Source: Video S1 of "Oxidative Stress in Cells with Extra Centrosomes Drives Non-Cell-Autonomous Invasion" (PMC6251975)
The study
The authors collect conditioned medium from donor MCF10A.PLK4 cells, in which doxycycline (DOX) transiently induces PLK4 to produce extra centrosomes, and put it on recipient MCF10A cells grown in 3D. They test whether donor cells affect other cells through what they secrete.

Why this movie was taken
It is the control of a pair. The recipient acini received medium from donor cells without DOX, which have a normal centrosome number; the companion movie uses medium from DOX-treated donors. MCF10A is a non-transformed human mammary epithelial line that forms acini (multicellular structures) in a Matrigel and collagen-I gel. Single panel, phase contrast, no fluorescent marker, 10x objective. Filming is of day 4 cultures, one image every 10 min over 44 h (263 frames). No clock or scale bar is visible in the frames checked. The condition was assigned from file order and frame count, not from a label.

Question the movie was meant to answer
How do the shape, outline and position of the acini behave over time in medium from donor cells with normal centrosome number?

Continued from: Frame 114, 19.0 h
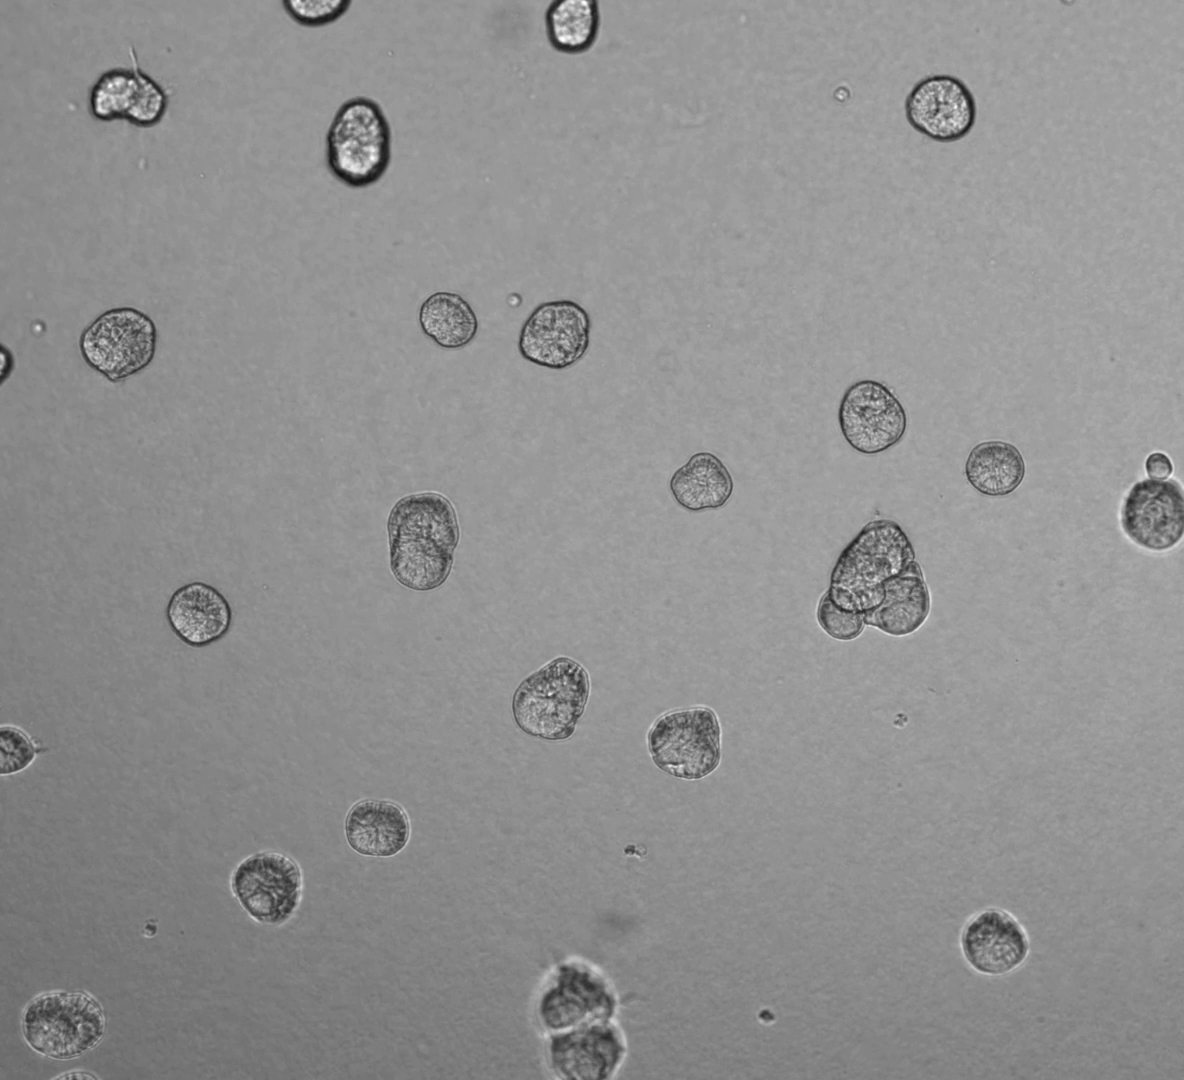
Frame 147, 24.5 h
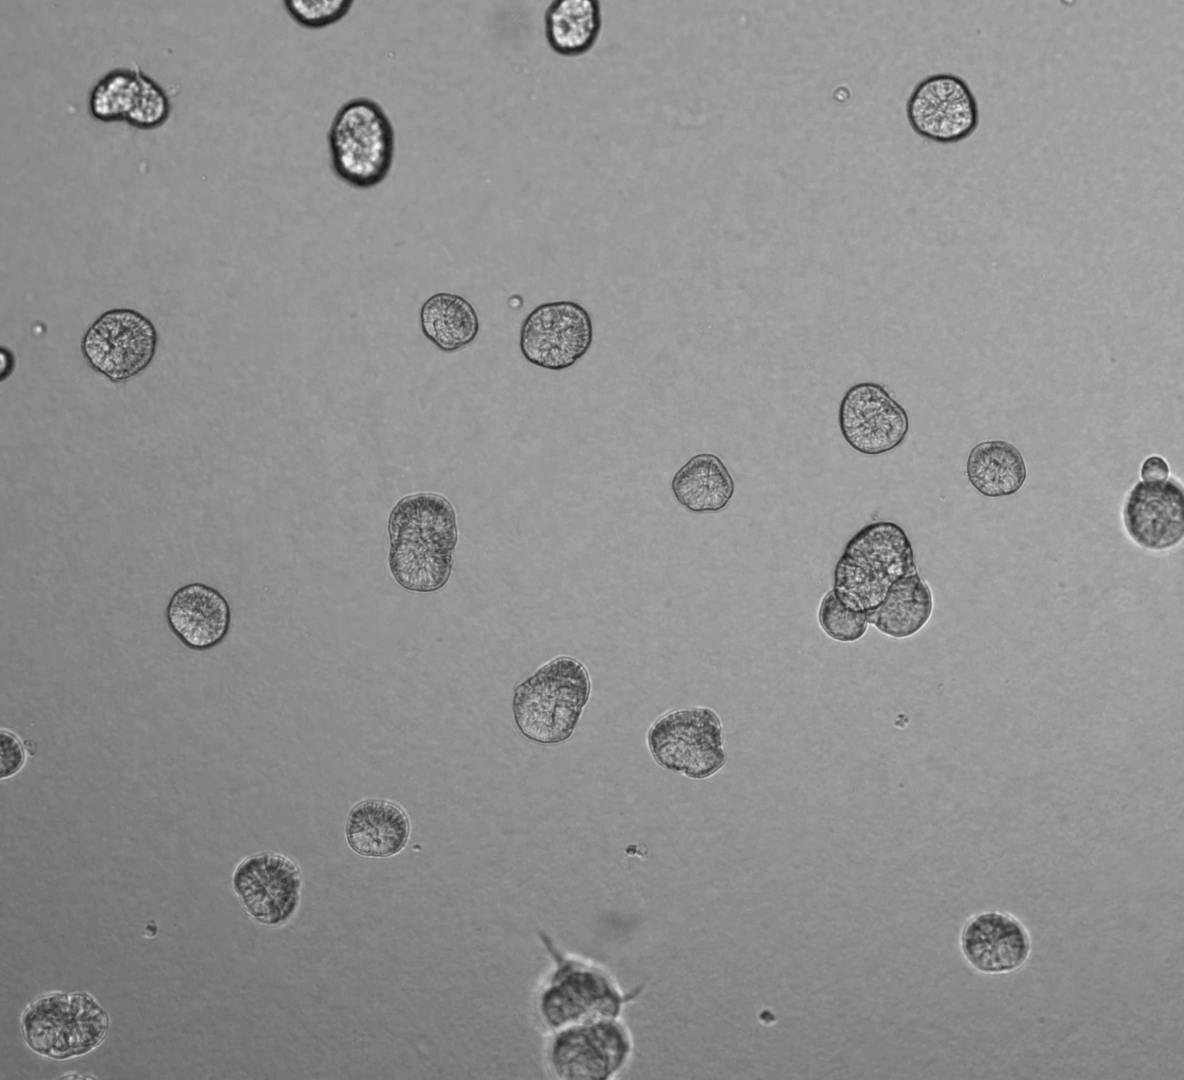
Several acini now look more radially organised: in the upper-right acinus and a few near the lower and left edges, borders run inward from the rim, as if wedge-shaped cells converge on the centre. This would fit cells aligning along an inside-outside axis, but turning could also bring such a view into focus, and no lumen is evident. Outline growth is levelling off, the median area standing about 20% above that at 1.2 h, so cells are now reorganising within a nearly constant envelope.

The long acinus loses its overlapping internal crease and shows a shallow waist, so its lobes probably shifted or turned and did not separate. The largest acinus keeps its lobes, while others dent or become more lobed.

The strongest protrusions come from the pair at the lower edge. Its side process lengthens, and a second one emerges from about 19.6 h; both persist with broad bases, suggesting anchored, probably actin-rich extensions. No cell body clearly follows, although this pair is out of focus. The upper-left pair's process forks at about 21–22 h and then shortens, and the left-edge acinus loses its point and rounds up again. Protrusion therefore remains local and often reversible in control medium.

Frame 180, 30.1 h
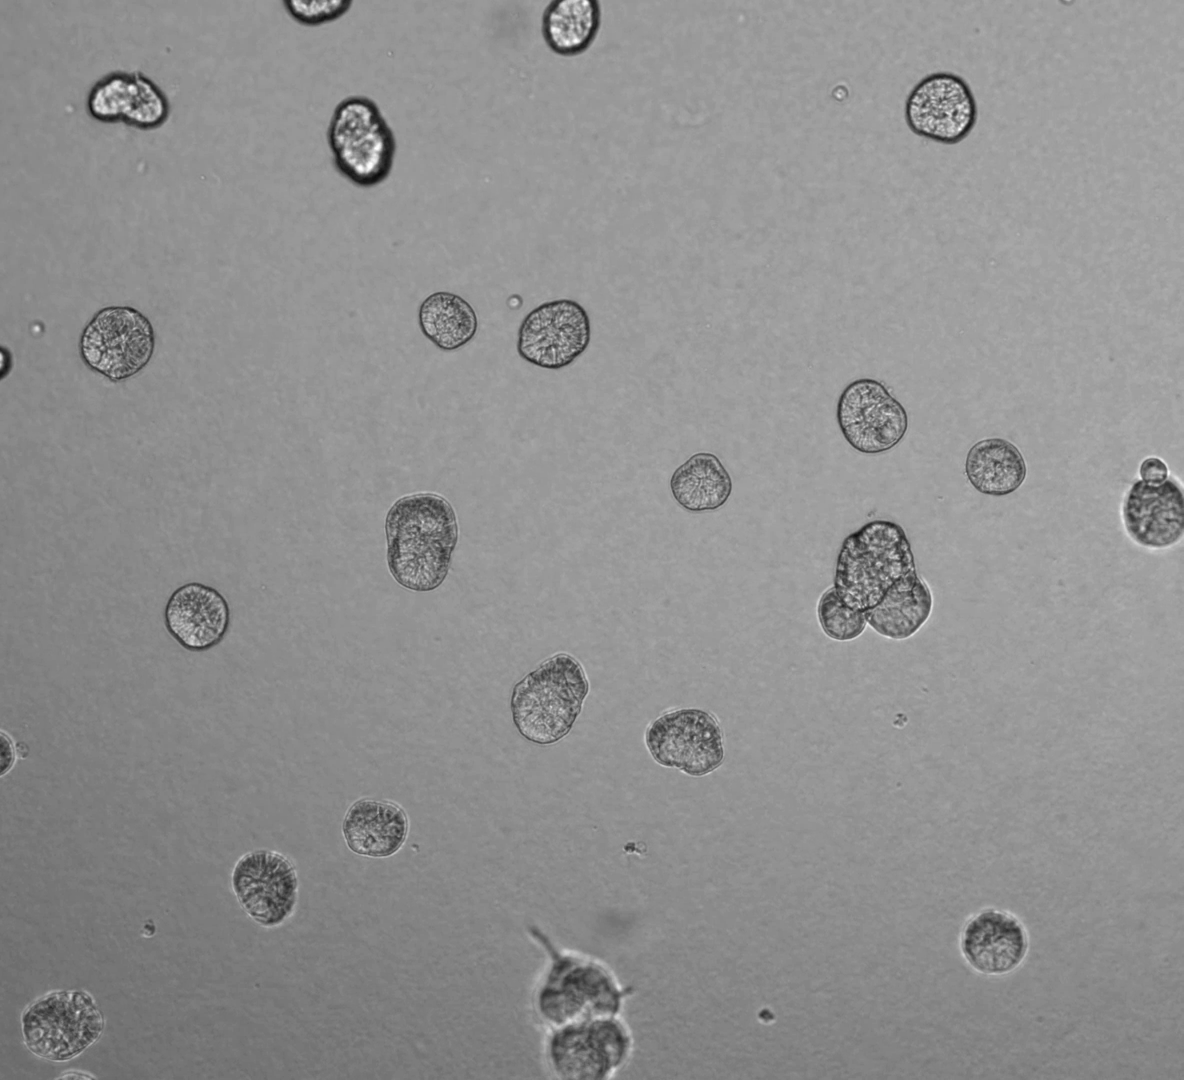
The radial pattern proves temporary in some acini. The upper-right acinus and the one at mid-left lose their inward-running borders, while others near the left and lower edges keep theirs. This weakens the idea of steadily maturing apical-basal order and favours cell rearrangement or turning that brings different views into focus. Round internal bodies show up late in a few acini, and in the right-edge acinus one is clear around 28–29 h and then fades. Rounded cells, vacuoles or small cavities could all look this way, but none establishes a lumen.

Outlines still relax: the notched acinus right of centre smooths its ragged side, the lobed acinus at lower left evens out, and the long acinus partly fills its waist. The largest acinus keeps its lobes, though its oval lobe becomes blunter.

In the lower-edge pair, the longer process persists and its base thickens, while the other shortens. The longer one is probably anchored to matrix, but no cell body visibly enters it, so invasion is still not evident.

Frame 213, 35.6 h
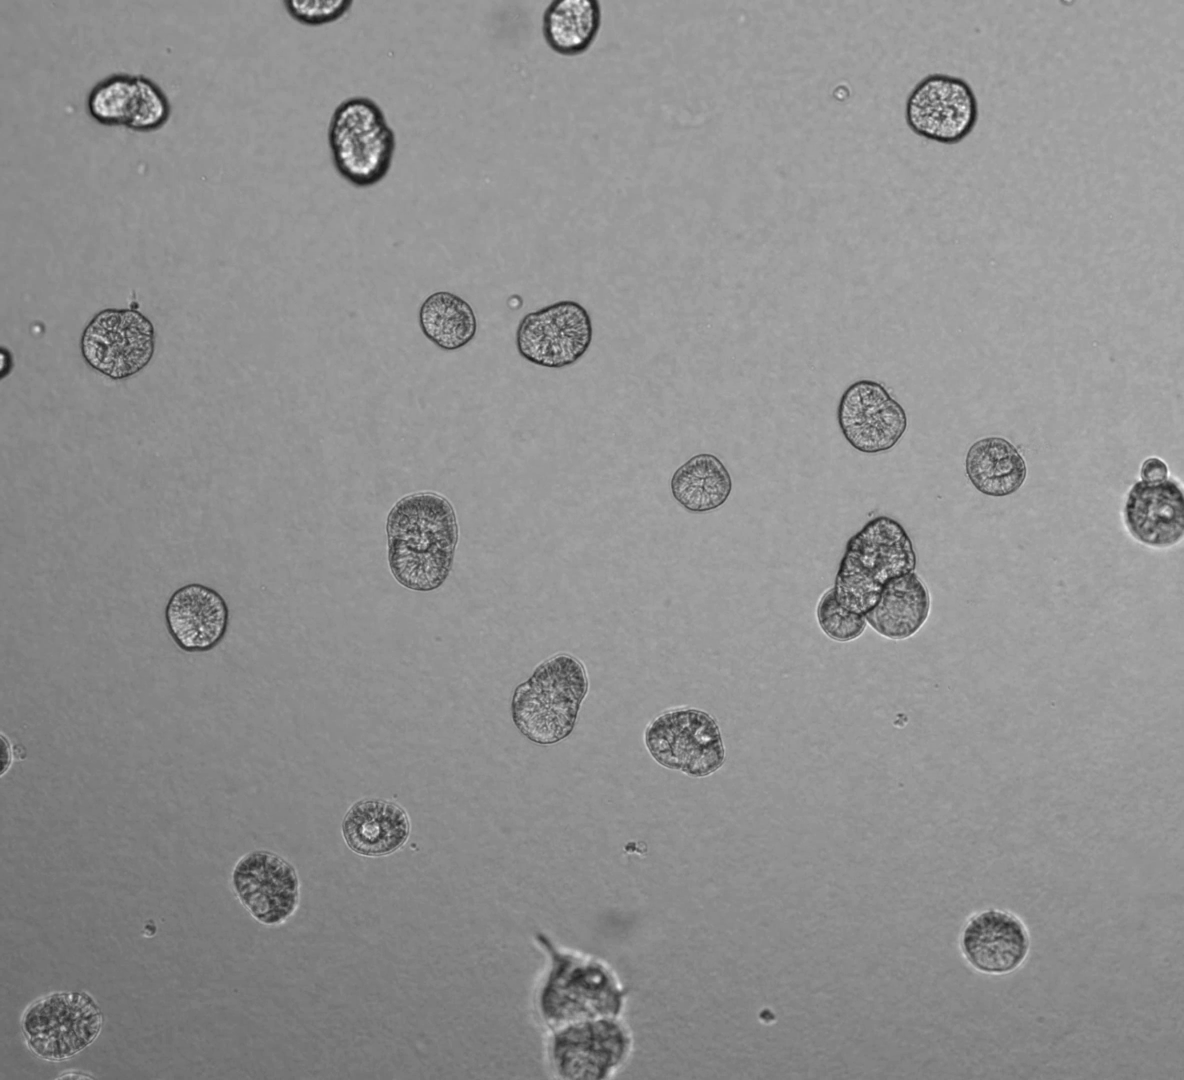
Some acini may now be opening a central cavity. In the small acinus at lower left, a round body appears near the centre by about 33 h, then persists and sharpens within a ring of radially aligned cells at 35.6 h. Its position, and a duration longer than typical mitotic rounding, make an early lumen more plausible than earlier ring-like bodies did, although a dying inner cell or vacuole remains possible. In other MCF10A cultures, apoptotic clearance of inner cells hollows the acinus (PMC3689819). Off-centre bodies appear at the same time in the acinus right of the lower centre, from about 33 h, and in the lower-edge pair, from about 33–34 h, so the change is not confined to centres. Radial borders strengthen in the small central acinus and the long acinus, so renewed inside-outside organisation is possible.

Remodelling continues: the acinus near the centre of the lower half becomes notched again. The mid-left acinus grows a tiny tuft from about 32–33 h, with a small dark body, perhaps a bleb or shed fragment, at its foot and fine spikes beyond. The lower-edge pair's processes shorten, with no cells following.

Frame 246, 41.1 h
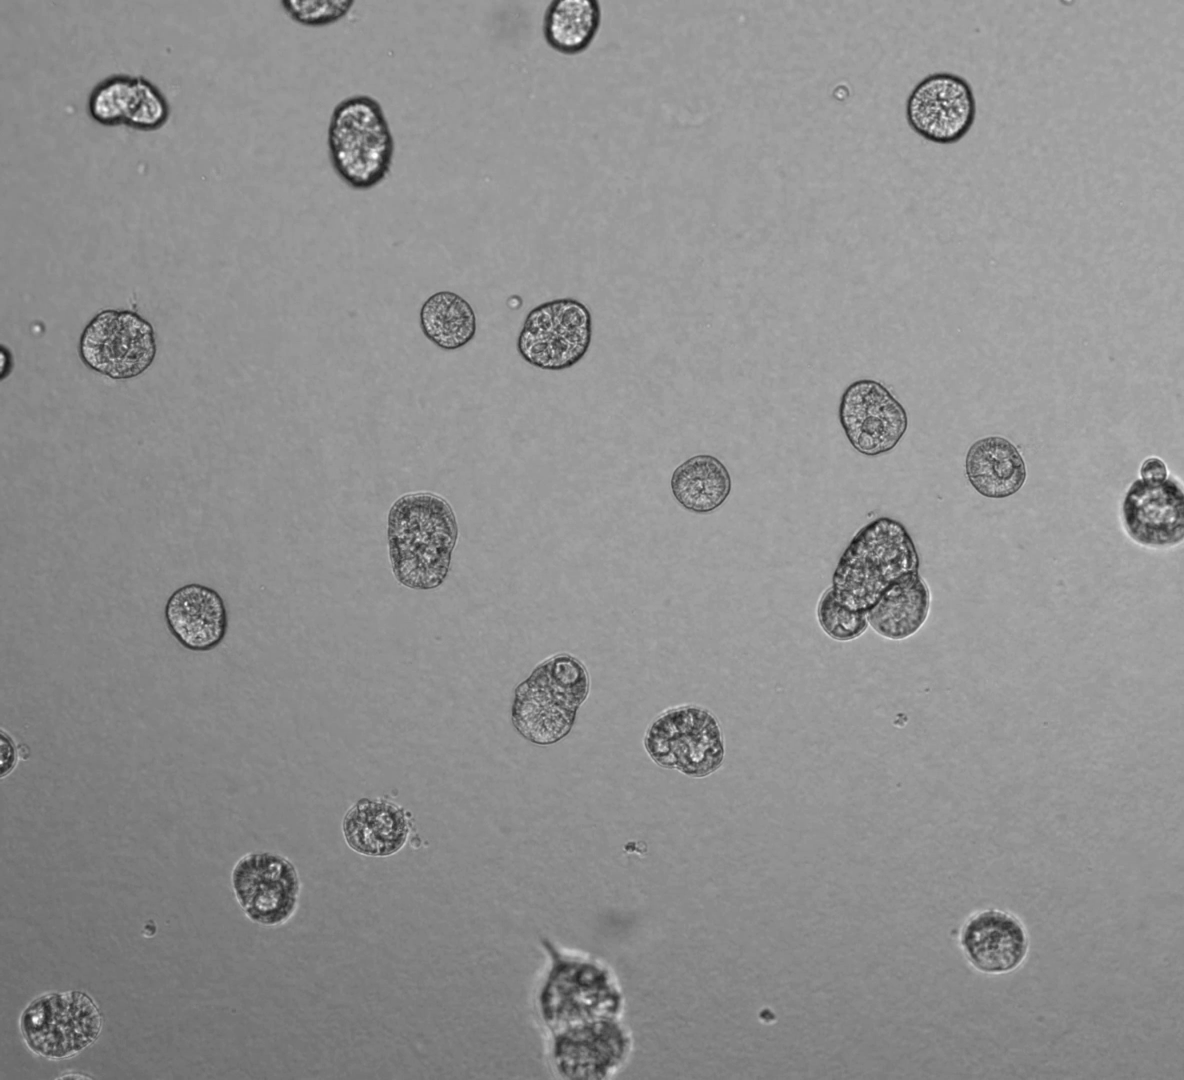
Round compartments are now forming inside many acini, so the cells' interior arrangement is changing more than their outer boundary. The acinus right of centre gains a sharp dark ring from about 37.5 h and a paler one beside it from about 38 h; others appear at the upper end of the notched lower-central acinus from about 39 h, and as several bodies in the upper-central acinus by about 40 h. Their number and off-centre positions fit dying or engulfed cells, vacuoles or small separate cavities better than one shared lumen. MCF10A cells are known to engulf neighbours (entosis) and to clear inner cells by apoptosis, but phase contrast cannot separate these. The right-edge acinus is the exception: from about 40 h a broad clear area opens at its centre within a darker rim, the most lumen-like change so far.

The early-lumen reading for the small lower-left acinus now looks weak: its central body is gone by about 36 h, an off-centre one takes its place, and by 41.1 h it holds several bodies, with round blebs and small fragments outside. That favours cell death.

Outlines stay cohesive: the upper-central acinus smooths its dent, and the largest acinus's oval lobe evens out. The lower-edge process persists without cells following it, so invasion remains absent.

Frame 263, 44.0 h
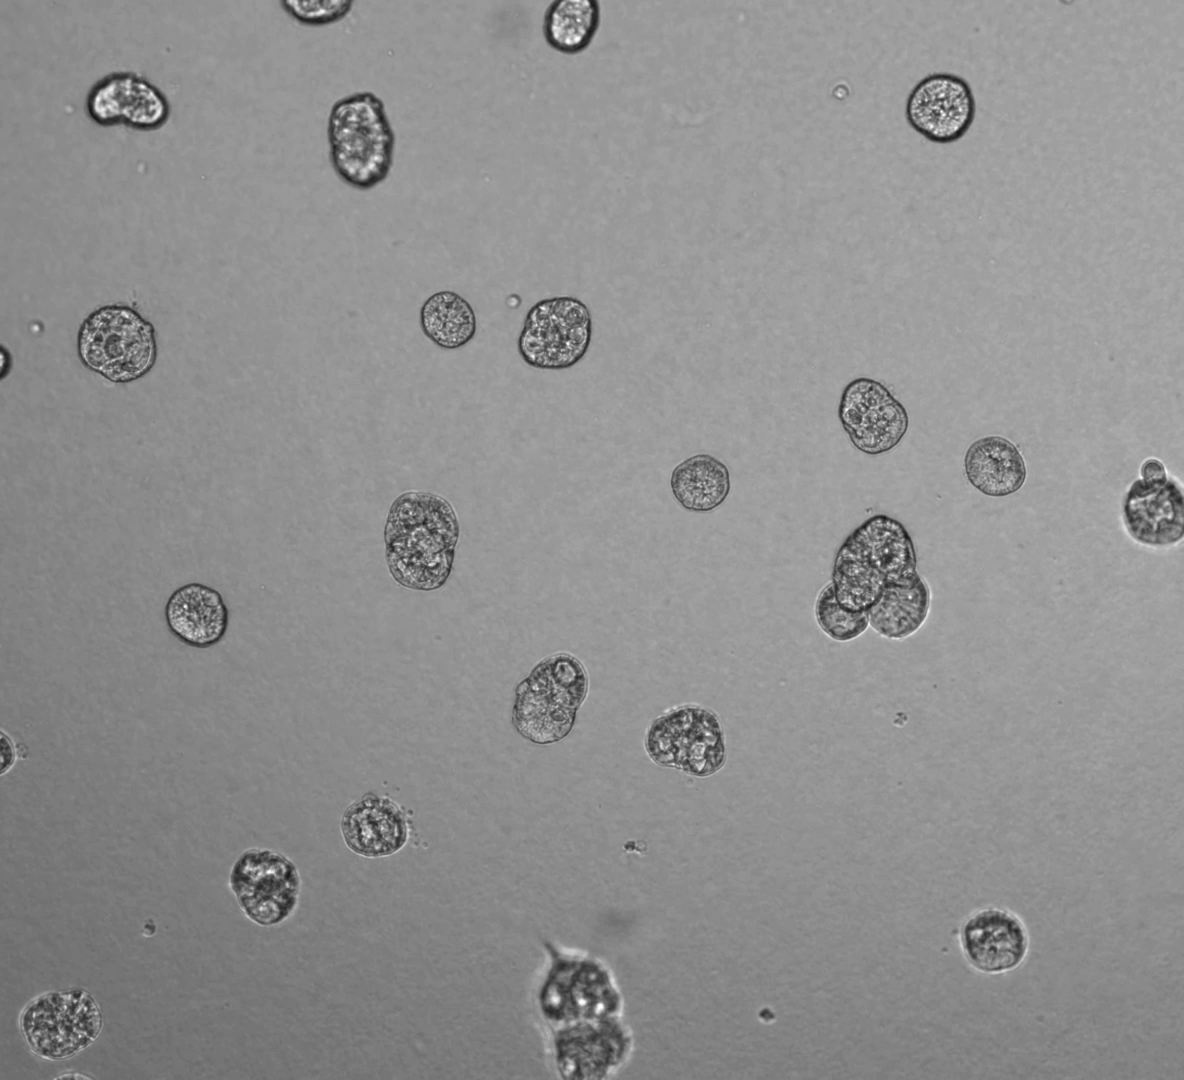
The acini end cohesive and in place but larger than they began, the median outline covering roughly a fifth to a quarter more area, while their cells keep rearranging. The mid-left acinus loses its crease, rounds up and swells by about a tenth from about 42 h as nested rings fill it; fluid entry into new compartments could explain that. The long acinus regains a waist with an internal crease, and the largest acinus's oval lobe begins to bulge on one flank late. The upper-central acinus turns scalloped, probably reflecting individual cells bulging as local tension shifts, and the touching pair's dividing cleft softens.

The round compartments differ in lifetime. In the acinus right of centre, the dark ring vanishes between 42.0 and 42.2 h after nearly five hours, its paler neighbour fades about an hour later, and a fresh cluster opens along the far flank in the last hour. The ring in the notched lower-central acinus persists throughout. The right-edge acinus keeps its broad clear centre until about 43.7 h, when it breaks up within about 20 min, so even this cavity-like area was not stable. Mixed origins are likely, including engulfed or dying cells, vacuoles and small cavities; no lasting shared lumen is established.

The lower-edge process shortens but remains, still without a cell following. Over 44 h, ordinary donor secretion thus permits growth, protrusion and reversible remodelling, but no visible invasion in this field; any effect of extra centrosomes must be judged against that activity.

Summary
MCF10A acini are cohesive epithelial bodies. Their junctions and cortical tension probably hold the outer boundary while cells rearrange inside. Over 44 h in control medium most stay in place and grow: the median outline gains about 20% in area by 24 h, then stays nearly flat until a late swelling in a few. The spread is wide, from no gain to about half again. The largest acinus shows a crease from about 2 h and is divided into lobes by about 10 h. Other notches and bulges form and smooth over hours. Single acini that could be followed show no sustained in-plane spinning, so this is mostly local rearrangement; rolling out of the plane is not excluded.

Protrusion is local. The upper-left touching pair extends and retracts thin processes until about 24 h and moves toward them by more than half an acinus diameter, mostly between 4 and 14 h, as if pulling on matrix; it slips back slightly once they shorten. The lower-edge pair grows two broad-based processes from about 17.6 and 19.6 h; one persists to the end with no cell visibly following.

Inside, radial borders are present in some acini from the start and come and go. From about 33 h, and widely from 38 h, round compartments and coarse texture spread through many acini. Dying or engulfed cells, vacuoles or small cavities could explain them. Even the most lumen-like case, in the right-edge acinus, breaks up after about four hours.

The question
In medium from donors with normal centrosome number, the acini remain compact, smooth to lobed, and, apart from shared drift and the migrating upper-left pair, essentially stationary. Their outlines remodel reversibly, and no multicellular strand enters the gel. Comparing 0.0, 19.0 and 44.0 h shows this. The baseline is not free of protrusions, as the lower-edge pair shows at 30.1 h.

The movie answers the descriptive question clearly for this field. It answers only partly whether invasion is absent, because the lower-edge pair is out of focus and depth is not resolved. Another 44 h movie of the set, presumably the companion, shows many protrusions at its start and cells linking into strands by about 19 h, so invasion would be visible at this scale. That field differs from the first frame on, and one field each cannot establish what extra centrosomes change; replicate fields are needed.

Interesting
1. Late round compartments do not simply follow acinus size: one of the smallest acini, at lower left, is among the most altered, while the largest changes little in texture. The change is stronger toward the lower part of the field, where acini also lie at a different depth, so depth, local medium or light stress may matter. I am confident of the change, less so of its pattern. Live caspase and membrane reporters in 3D, with unilluminated controls, would test it.

2. Acini may merge as well as split. The upper-left pair's dividing cleft softens into a bean-shaped outline, and the small right-edge body, separate at 3.9 h, contacts its larger neighbour by 19.0 h and later overlaps it. This could be tissue coalescence, but overlap in depth is possible; confidence is moderate. Mixing differently labelled acini and imaging E-cadherin and laminin in 3D would test it.

3. A few acini protrude strongly in shared medium, and the one pair with long thin processes is also the one that travels. Local matrix or cell state may set responsiveness, and traction through the processes may move the pair. Confidence is low with so few cases. Actin reporters with collagen reflection imaging, plus Rac or Arp2/3 inhibition, would help.

